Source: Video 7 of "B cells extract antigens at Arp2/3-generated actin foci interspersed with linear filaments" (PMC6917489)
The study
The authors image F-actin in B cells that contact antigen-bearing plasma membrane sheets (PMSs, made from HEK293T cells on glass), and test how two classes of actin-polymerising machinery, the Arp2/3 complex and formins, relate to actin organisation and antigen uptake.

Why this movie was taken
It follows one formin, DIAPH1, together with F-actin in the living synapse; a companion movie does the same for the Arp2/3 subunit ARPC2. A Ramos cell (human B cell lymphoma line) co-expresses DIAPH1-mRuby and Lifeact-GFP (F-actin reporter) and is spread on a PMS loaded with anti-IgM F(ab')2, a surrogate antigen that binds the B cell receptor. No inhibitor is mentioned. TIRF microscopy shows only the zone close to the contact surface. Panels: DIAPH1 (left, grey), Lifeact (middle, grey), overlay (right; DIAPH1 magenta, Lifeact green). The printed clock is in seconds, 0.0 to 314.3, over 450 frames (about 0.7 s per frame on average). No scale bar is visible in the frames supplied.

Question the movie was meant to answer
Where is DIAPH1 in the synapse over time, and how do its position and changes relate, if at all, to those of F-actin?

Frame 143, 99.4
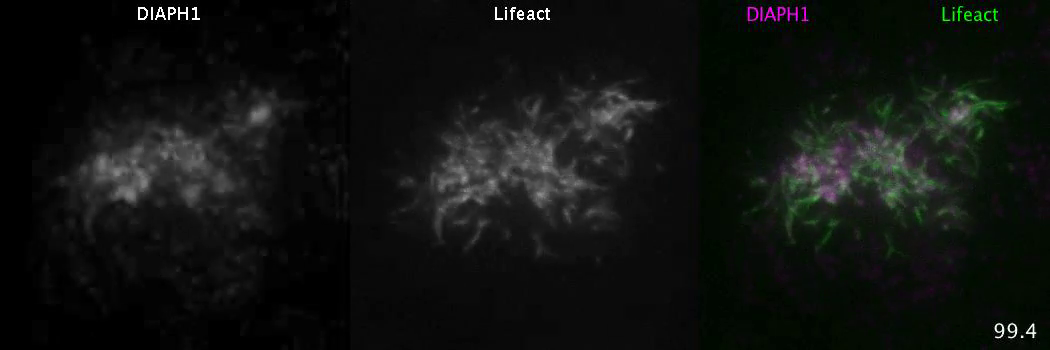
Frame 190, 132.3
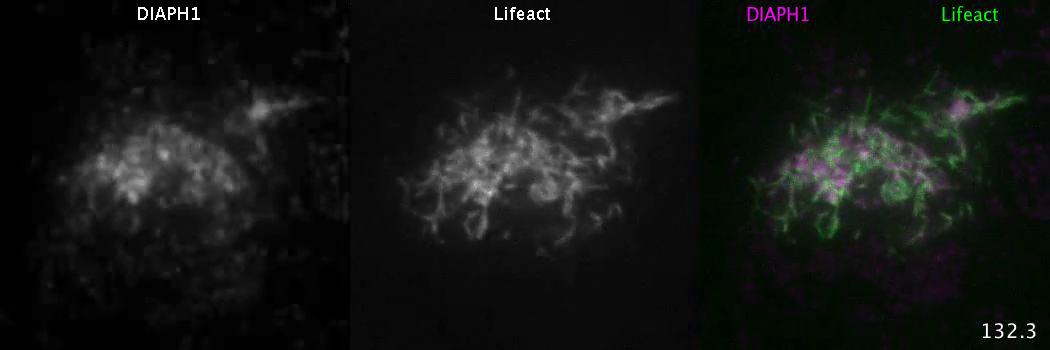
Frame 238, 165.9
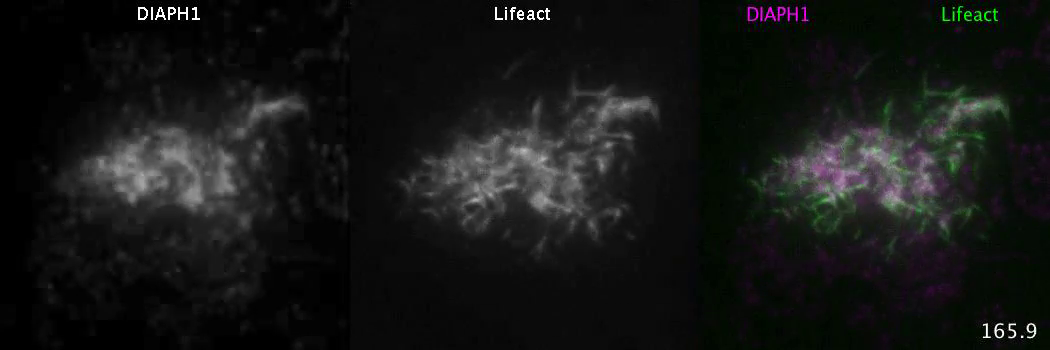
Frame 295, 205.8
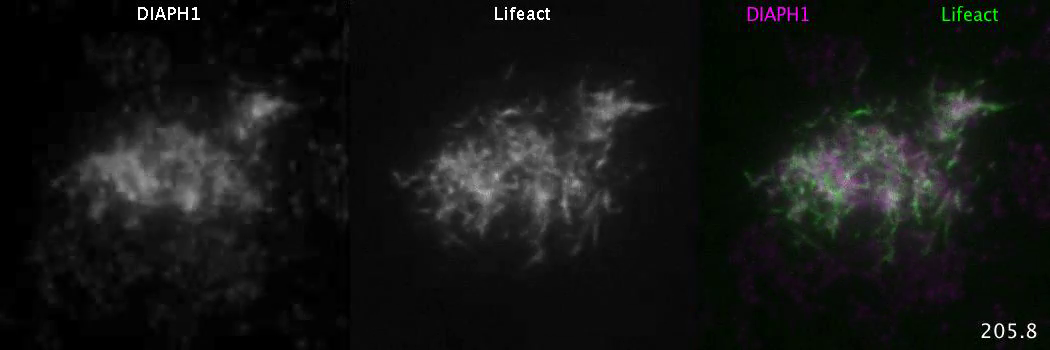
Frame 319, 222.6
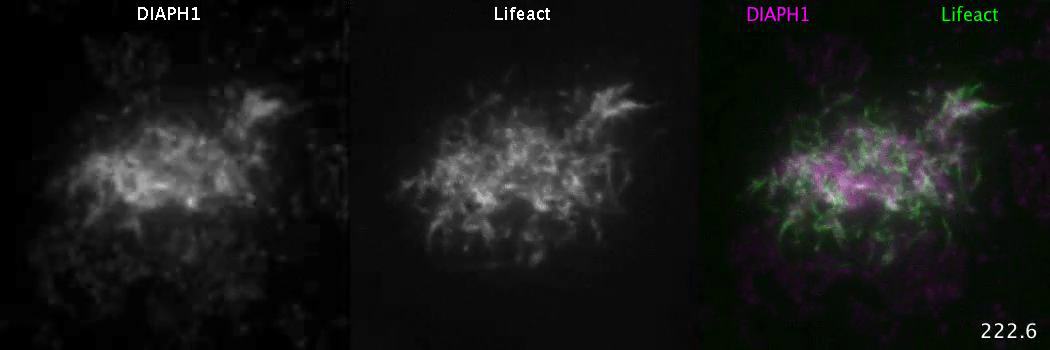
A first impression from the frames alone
A lasting DIAPH1-rich zone does not match the actin remodelling beneath it. Seen: the brightest broad DIAPH1 region shifts from a central band to the flank by about 78 s and lies mostly there to the end, most steadily from about 160 s, while dense Lifeact structures appear and vanish elsewhere and the fibres in the zone keep changing. In the overlay this zone is the most DIAPH1-dominated part of the synapse. Known: RhoA releases DIAPH1 autoinhibition and recruits it to membrane. Inference: a stable signalling or membrane domain may retain formin without making dense or lasting bundles, giving the synapse a slow polarity over fast actin turnover. Cytosolic volume, or a membrane compartment close to the glass, could also do this.

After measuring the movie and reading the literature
Formin-bright patch outlasts actin fibres, but is not special
In one B cell a broad patch rich in the fibre-building protein DIAPH1 stays in roughly the same place for about four minutes while actin fibres change, but it is not shown to be special: an Arp2/3 subunit does the same in one of two cells, the other DIAPH1 cell does not show a fixed maximum, and image correction may make the patch look stronger.

A B cell pressed on an antigen-bearing membrane rebuilds its actin constantly. The first reader proposed that the formin DIAPH1 ignores this and sits in a lasting zone, perhaps set by RhoA or a membrane domain. The decisive tests, a volume or membrane marker, a RhoA sensor and raw intensities, do not exist for this cell, so any cause is inference.

The zone is there in 1 of 2 DIAPH1 cells. In Video 7, after about frame 100, the coarse DIAPH1 maximum stays within about 20 pixels while that of Lifeact jumps (median wander 5.9 versus 30.3 px). A zone picked on frames 110-200 keeps 1.56 times the DIAPH1 of the rest at the end, when its Lifeact excess is 1.22. But the maximum began there, left and returned. DIAPH1 is not blind to actin: coarse maps correlate at 0.88, and the two covary inside the zone (r 0.66). The point of greatest DIAPH1 excess wanders as much as Lifeact (0.127 versus 0.131 cell diameters), and the zone's ratio is only at the 87th percentile of equal discs.

Controls are mixed. With the same windows and scaled smoothing in four movies, a maximum steadier than Lifeact occurs in 1 of 2 DIAPH1 cells and 1 of 2 ARPC2 cells. In the ARPC2 cell of Video 6 the excess over Lifeact lasts longer than in Video 7 (0.50 versus 0.29 at 105 s). In Video 11, also ARPC2, it does not (0.25 at 42 s, against 0.55 and 0.65 in the DIAPH1 cells), which speaks against my reading. Two cells per protein cannot decide this, and Video 12 lasts only 54 s.

The display adds doubt. Red background outside the cell rises about fifteenfold while the cell rises two- to threefold, consistent with the corrections in Methods. The zone's excess climbs alongside (r 0.88); both are trends, so this is not proof, but growing magenta cannot be read as recruitment.

My reading, about 65%, is a slow diffuse mRuby pool beside a sharp filament marker, exaggerated by correction. Edge distance does not explain the residual, and fine DIAPH1-actin coupling is weaker inside the zone (0.33 versus 0.51), so a true formin domain keeps about 9%.

The paper already says DIAPH1 is more diffuse and follows foci less precisely than ARPC2; Fig. 3D shows one-sided haze. No opened figure or passage reports a zone or its duration. Related papers place mDia1 action at the synapse edge and RhoA signalling at the synapse as a whole.

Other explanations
1. Fixed red background under the cell, amplified by correction, about 12% as sole cause. For: red texture outside the cell is as long-lived as DIAPH1 texture inside (0.57 at 105 s); red-only patch reaches 24 coarse grey levels, and 24 in the zone with none elsewhere would cancel the late excess (my arithmetic from the frame-420 row of a check: (124-24)/82=1.22 against Lifeact 1.22). Against: extreme case; the residual maximum moves about 20 px; patch pattern correlation 0.86 is only a little above its 6-px shift control, 0.75, and the patch window also correlates with Lifeact (0.60), so it is not a clean background sample.
2. RhoA or membrane domain retaining DIAPH1 (first reader), about 12%. For: steady zone and growing ratio in Video 7; residual persistence in 2 of 2 DIAPH1 cells against 1 of 2 ARPC2; weaker fine coupling in the zone. Against: fixed maximum in 1 of 2 DIAPH1 cells only; ARPC2 matches it in 1 of 2; residual maximum wanders as Lifeact does; ratio not exceptional. Mechanism wholly untested.
3. Antigen-rich sheet holding DIAPH1, below 5%: 1 of 1 testable DIAPH1 movie is against (Video 12, coarse DIAPH1-antigen r -0.30 to -0.01); antigen not shown in Video 7.
4. DIAPH1 excess predicting later actin, below 5%: residual-to-later-Lifeact r at most 0.22.

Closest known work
Nearest: PMC6917489 (source, passages and figures opened): same movie; diffuse DIAPH1 loosely coupled to actin foci. Left as new: only the coarse position over minutes, in 1 cell.
PMC9142150 (passages opened): mDia1 creates actin arcs at the outer synapse edge in B cells, by knockdown and SMIFH2 with ICAM-1; the passages read show no persistent mDia1 zone.
PMC9592083 (passages opened): GEF-H1 and RhoA restrict actin nucleation to the B cell synapse, formins proposed downstream; synapse versus rest of cell, not a domain within it.
PMC3708132 (search listing only): formins in T cell centrosome polarisation; a lead for 'faces the MTOC', untested.
PMC2948013 (search listing only): DRFs inactive without Rho.

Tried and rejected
Repeated frames: none. Misregistration: about 1 px in Video 7. Edge geometry as sole cause: rejected. Antigen template: no positive coarse correlation in Video 12. Uniform pedestal as sole cause: rejected; patterned background not excluded. My first claim that all three other movies repeat the effect was dropped after matched windows, with smoothing scaled to cell size, gave 1 of 3 for the fixed maximum. 'ARPC2 does the same' is narrowed to 1 of 2 cells. Not runnable: raw data, volume or membrane marker, RhoA sensor, longer DIAPH1 movies.

